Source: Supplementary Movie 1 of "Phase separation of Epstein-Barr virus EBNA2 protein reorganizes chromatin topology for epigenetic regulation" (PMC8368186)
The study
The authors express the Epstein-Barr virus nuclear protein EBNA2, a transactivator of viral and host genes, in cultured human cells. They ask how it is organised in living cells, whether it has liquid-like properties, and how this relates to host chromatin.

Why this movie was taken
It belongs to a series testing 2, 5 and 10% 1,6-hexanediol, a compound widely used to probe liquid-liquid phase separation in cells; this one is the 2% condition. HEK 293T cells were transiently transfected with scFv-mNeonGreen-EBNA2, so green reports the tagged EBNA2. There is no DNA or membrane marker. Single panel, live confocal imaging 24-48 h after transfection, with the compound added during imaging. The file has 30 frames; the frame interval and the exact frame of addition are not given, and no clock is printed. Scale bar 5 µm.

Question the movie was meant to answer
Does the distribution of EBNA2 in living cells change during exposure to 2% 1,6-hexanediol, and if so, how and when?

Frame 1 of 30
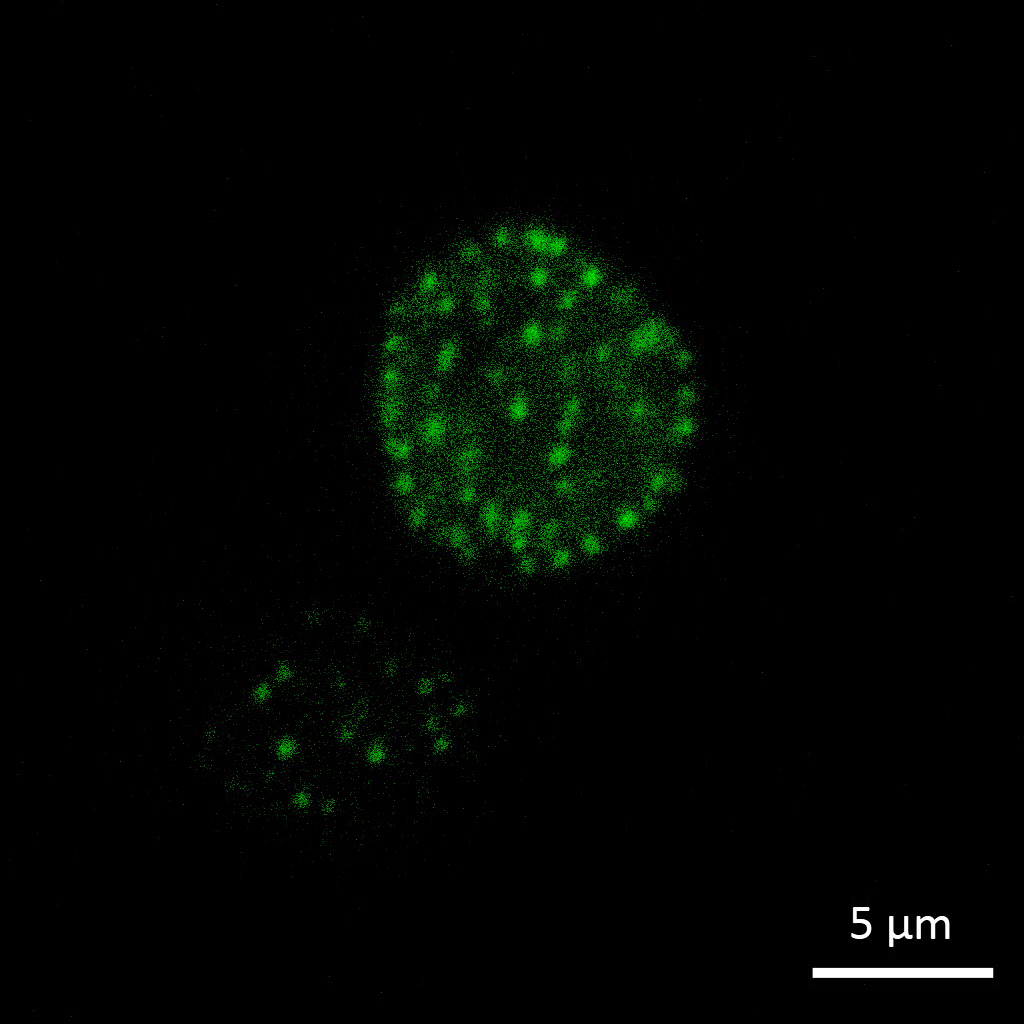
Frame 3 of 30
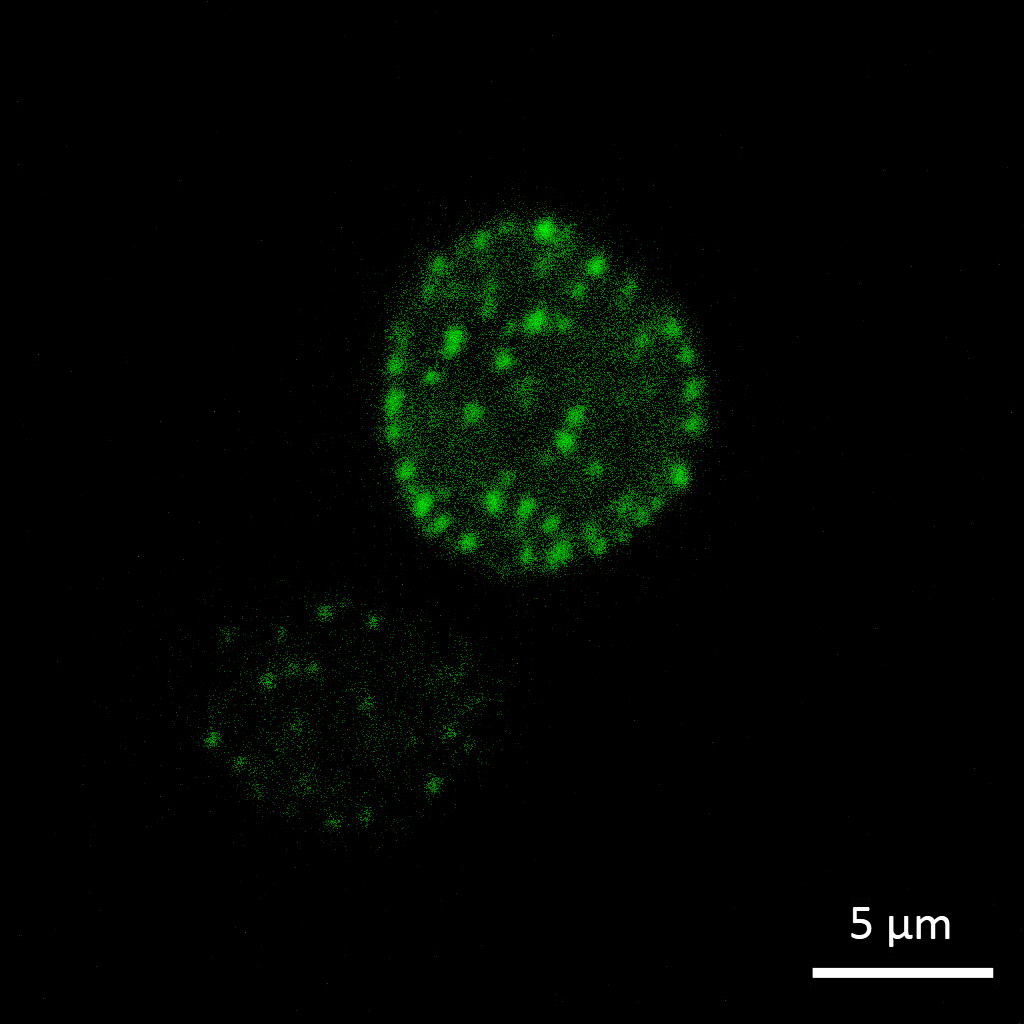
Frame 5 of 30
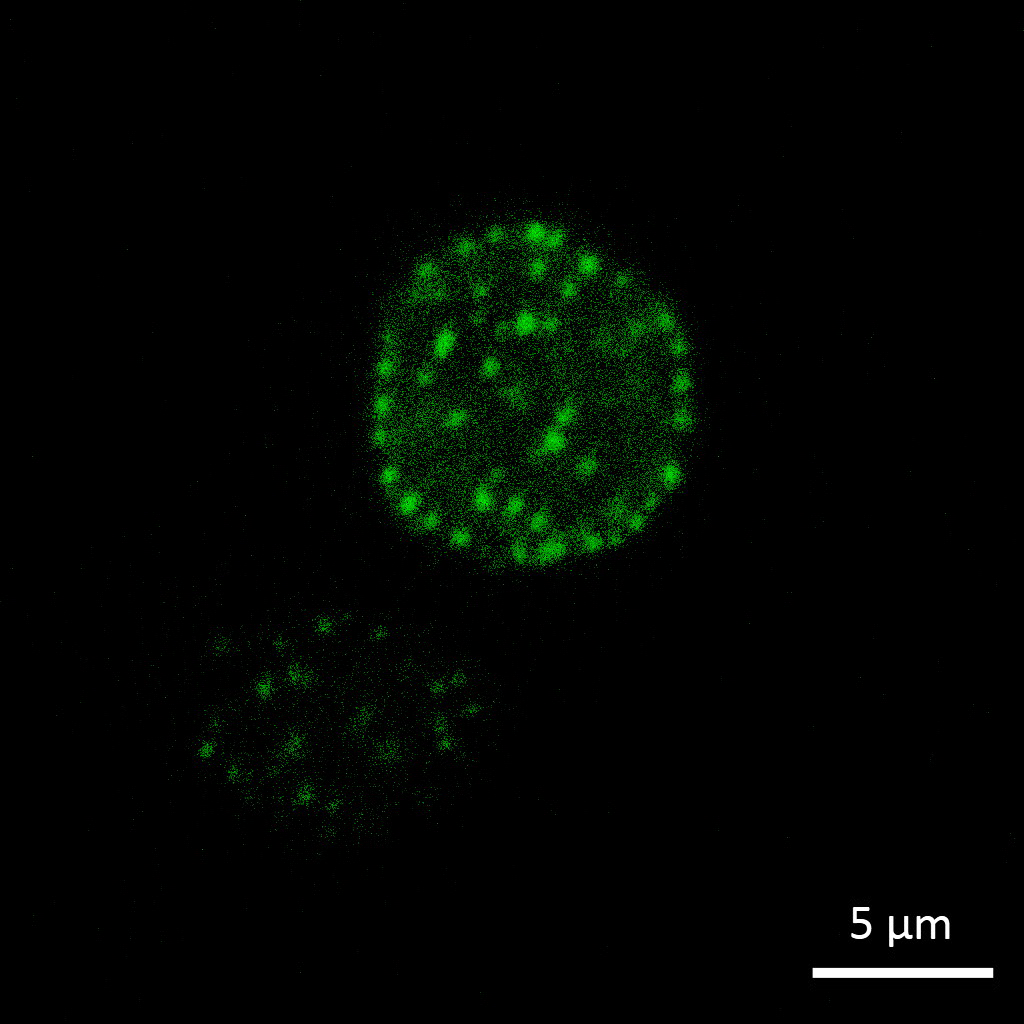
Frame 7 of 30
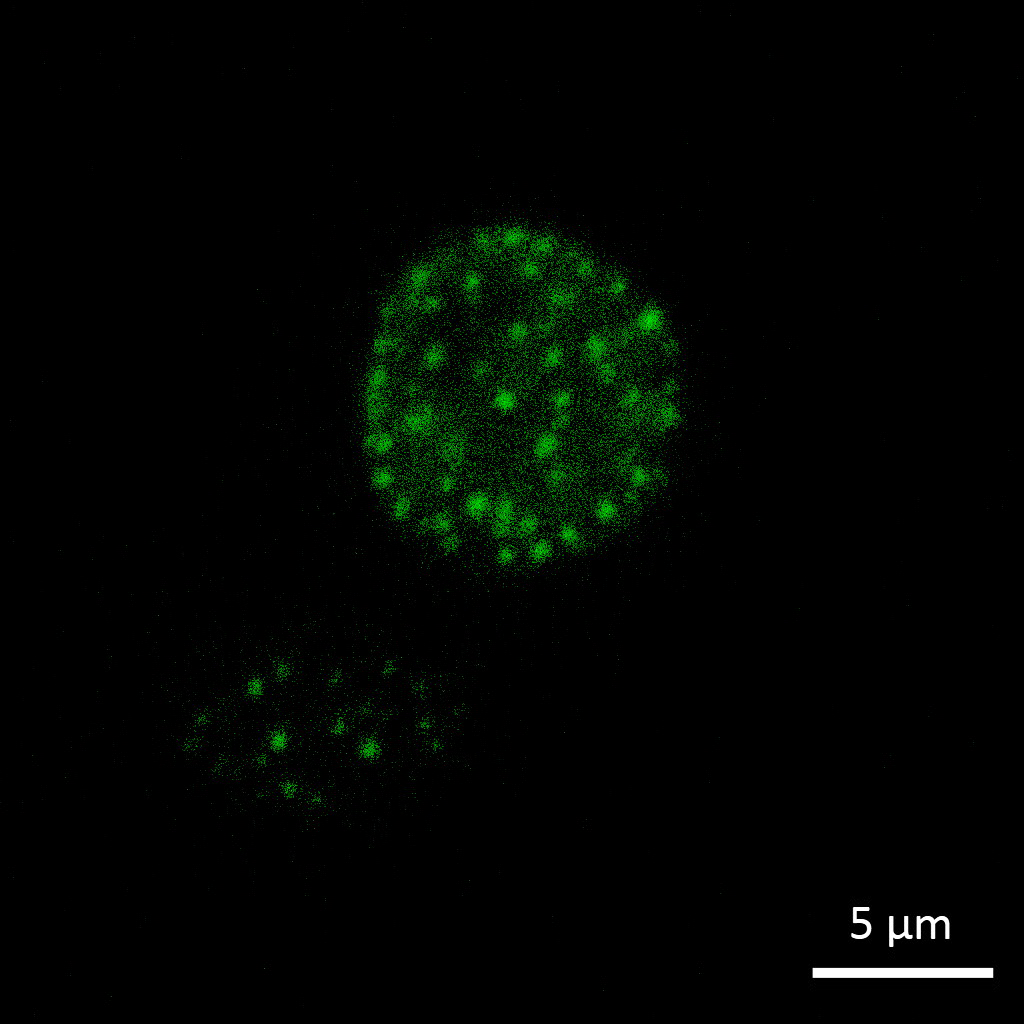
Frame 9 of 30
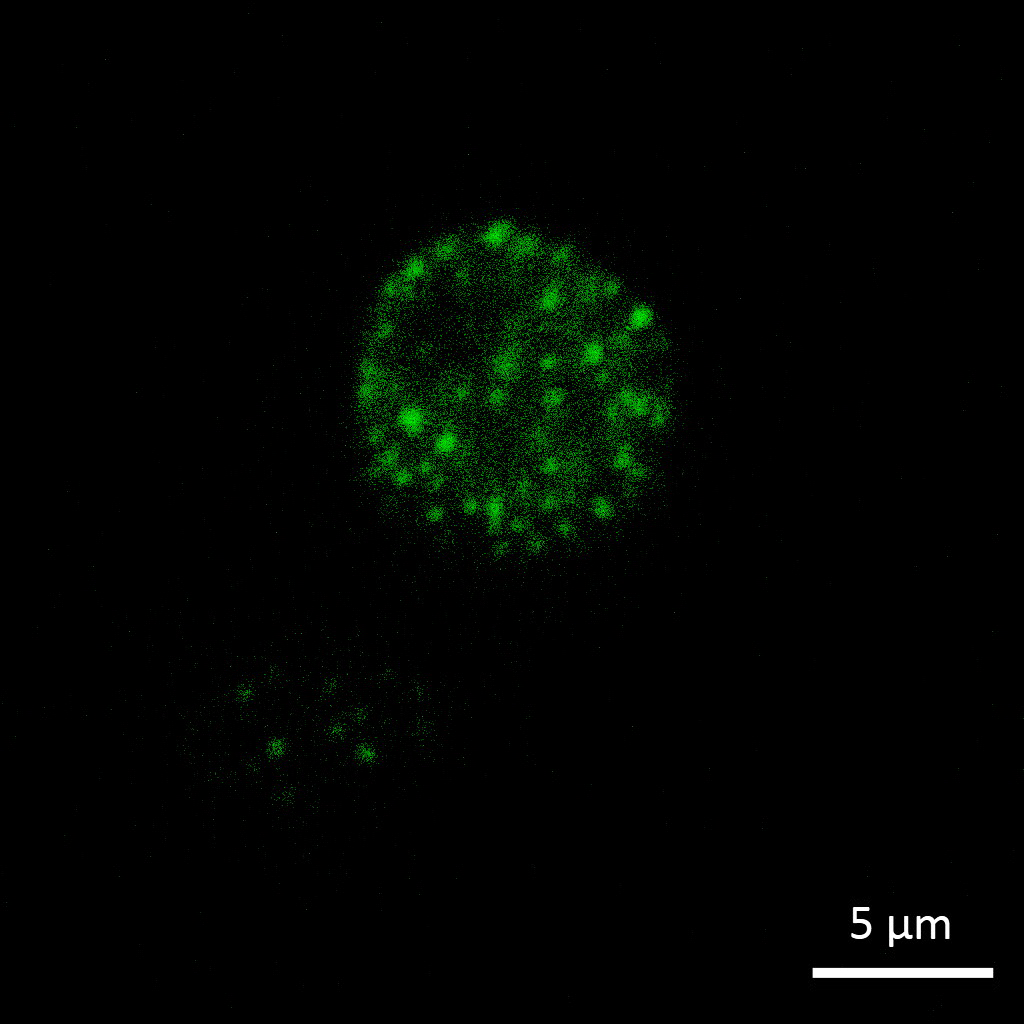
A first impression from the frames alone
Two nuclei with very different diffuse EBNA2 levels both form sharp foci. Seen: at frames 1 and 7 the neighbour has crisp, apparently in-focus foci over an almost dark nucleoplasm, while the bright nucleus has foci over a clear diffuse pool. Established: a simple one-component condensate at fixed conditions should have about the same dilute concentration whenever both phases coexist. Inference: EBNA2 foci may instead follow limiting binding sites or partners, or several-component assembly, where the dilute level rises with expression. Out-of-focus light and section depth could exaggerate the difference.

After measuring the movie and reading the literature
Dim nucleus forms EBNA2 spots too
In one pair of neighbouring nuclei, both gather a viral protein into sharp spots although the background between the spots looks about five times fainter in one of them; this is not what a simple one-protein droplet with a fixed saturation level would give, but it is a single pair, and display clipping and blur could shrink the gap a lot.

The deciding tests are missing: raw intensities, a measured detector offset, z-stacks and more cells. What follows rests on 1 pair of HEK 293T nuclei.

Early in the 2% hexanediol movie, a bright and a dim nucleus lie side by side and both hold sharp EBNA2 foci. A one-component condensate should keep the same protein level between its droplets in both. In the pixels it does not: in 8 of 8 frames, diffuse signal more than 0.5 µm from foci is 30-32 in the bright nucleus and 3.4-6.1 in the dim one, and no diffuse block of the first is as low as any of the second. The first reader's frames 1 and 7 exaggerate, because the dim nucleus is then off its widest section. At frames 3-4 both outlines are largest and the gap is 5.2-5.4-fold. The dim nucleoplasm is faint, not black. Foci differ less: about twofold in amplitude and 1.5-1.7-fold in density.

Several measurements went against a large gap. Haze in the bright nucleus is near 10 units; removing it leaves 3.3-3.6-fold. Background is clipped to zero, and the best noise fit includes a black-level cut; that fit gives about 3-fold, or 1.6 with haze also removed, and the worst case is 1.15. Correcting haze in both nuclei gives 2.75-6.3, an over-correction for the dim one. The direction holds under every correction tried, but near-equality is not excluded.

I lean, at about 40%, towards several-component or chromatin-seeded assembly; an imaging effect over a fixed level is close behind at about 33%. Cause and partners are untested. Free label is unlikely, since the protein is a direct fusion with one band. Limiting RBPJ sites alone do not fit: EBNA2 1-176 forms droplets and Δ1-176 does not. In the other two movies the dim neighbours show no sharp foci, so 1 of 3 dim neighbours has them.

The source paper's opened figures (1-6) do not plot this. It suggests threefold lower expression may explain why mCherry-EBNA2 lacks puncta; the dim nucleus is in mild tension with that, across different measures. 

The principle is known: several-component condensates do not fix their dilute level (PMC8289413), and BRD4 can form chromatin-stabilised clusters without a unique saturation level (PMC11238092). What is left is one EBNA2 example. Next: raw z-stacks of many cells, dilute against total, with the detector offset measured.

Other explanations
1. Display and optics make most of the gap (black-level cut, compression loss of dim blocks, haze in the bright nucleus) over a nearly fixed saturation level (about 33%). FOR: 99% zeros, signal-dependent variance/mean, block loss, best fit has an offset, corrected ratio can reach 1.15. AGAINST: needs a large offset and haze removed from the bright nucleus alone; otherwise 2.4x or more.
2. Saturation level differs between the two cells (cell cycle, modification, unequal hexanediol exposure), or foci are not at equilibrium (about 13%). FOR: addition frame unknown; FRAP about half recovered at 74 s (Fig. 2c). AGAINST: bright diffuse level steady at 31-34 over frames 1-15.
3. A non-assembling or sub-resolution pool in the bright nucleus (about 10%). AGAINST: one western band, a population measure. Sub-resolution clusters not excluded.
4. Different optical section alone (under 5%). AGAINST: gap persists at frames 3-4; it does explain the extra gap at frames 1 and 7.

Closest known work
Nearest: PMC8289413 (opened), a model of several-component condensates: one component holds its dilute level fixed, several do not; it matches Riback et al. 2020 titrations of NPM1 in cells. Same pattern; theory and other proteins, with a real titration. 
PMC11238092 (opened): BRD4 cells with more protein have more puncta; simulations read puncta at very low valence as chromatin-stabilised clusters without a unique saturation level. Same idea, other protein, with chromatin perturbed. 
PMC7268505 (opened): glucocorticoid receptor foci form in U2OS but not S2 cells at similar low level, so cofactors are needed. 
PMC8351520 (opened): EBNA2 and SRSF1/SRSF7; no dilute/dense comparison in passages read. 
Not opened: Riback 2020 (known only through PMC8289413) and an earlier EBNA2/EBNALP phase-separation paper (id from memory). 
Left as new: only that the pattern is seen with EBNA2, in 1 pair of cells.

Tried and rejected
- Movies 2 and 3 as replicates: their dim neighbours lack sharp foci; not usable, and possibly contrary. 
- Free label from two-part scFv tagging: rejected, direct fusion. 
- Section depth as sole cause: rejected at frames 3-4. 
- Light spilling from bright to dim nucleus: 0.05-0.24 at about 80 px, too small and would narrow the gap. 
- Offset correction by noise fit: run, not decisive, and its best fit went against a large gap. 
- Symmetric haze correction: run, widens the gap but over-corrects the dim nucleus. 
- Dissolution times of the two nuclei: not used, the dim nucleus drifts out of focus (56,000 to under 9,000 px by frame 12).

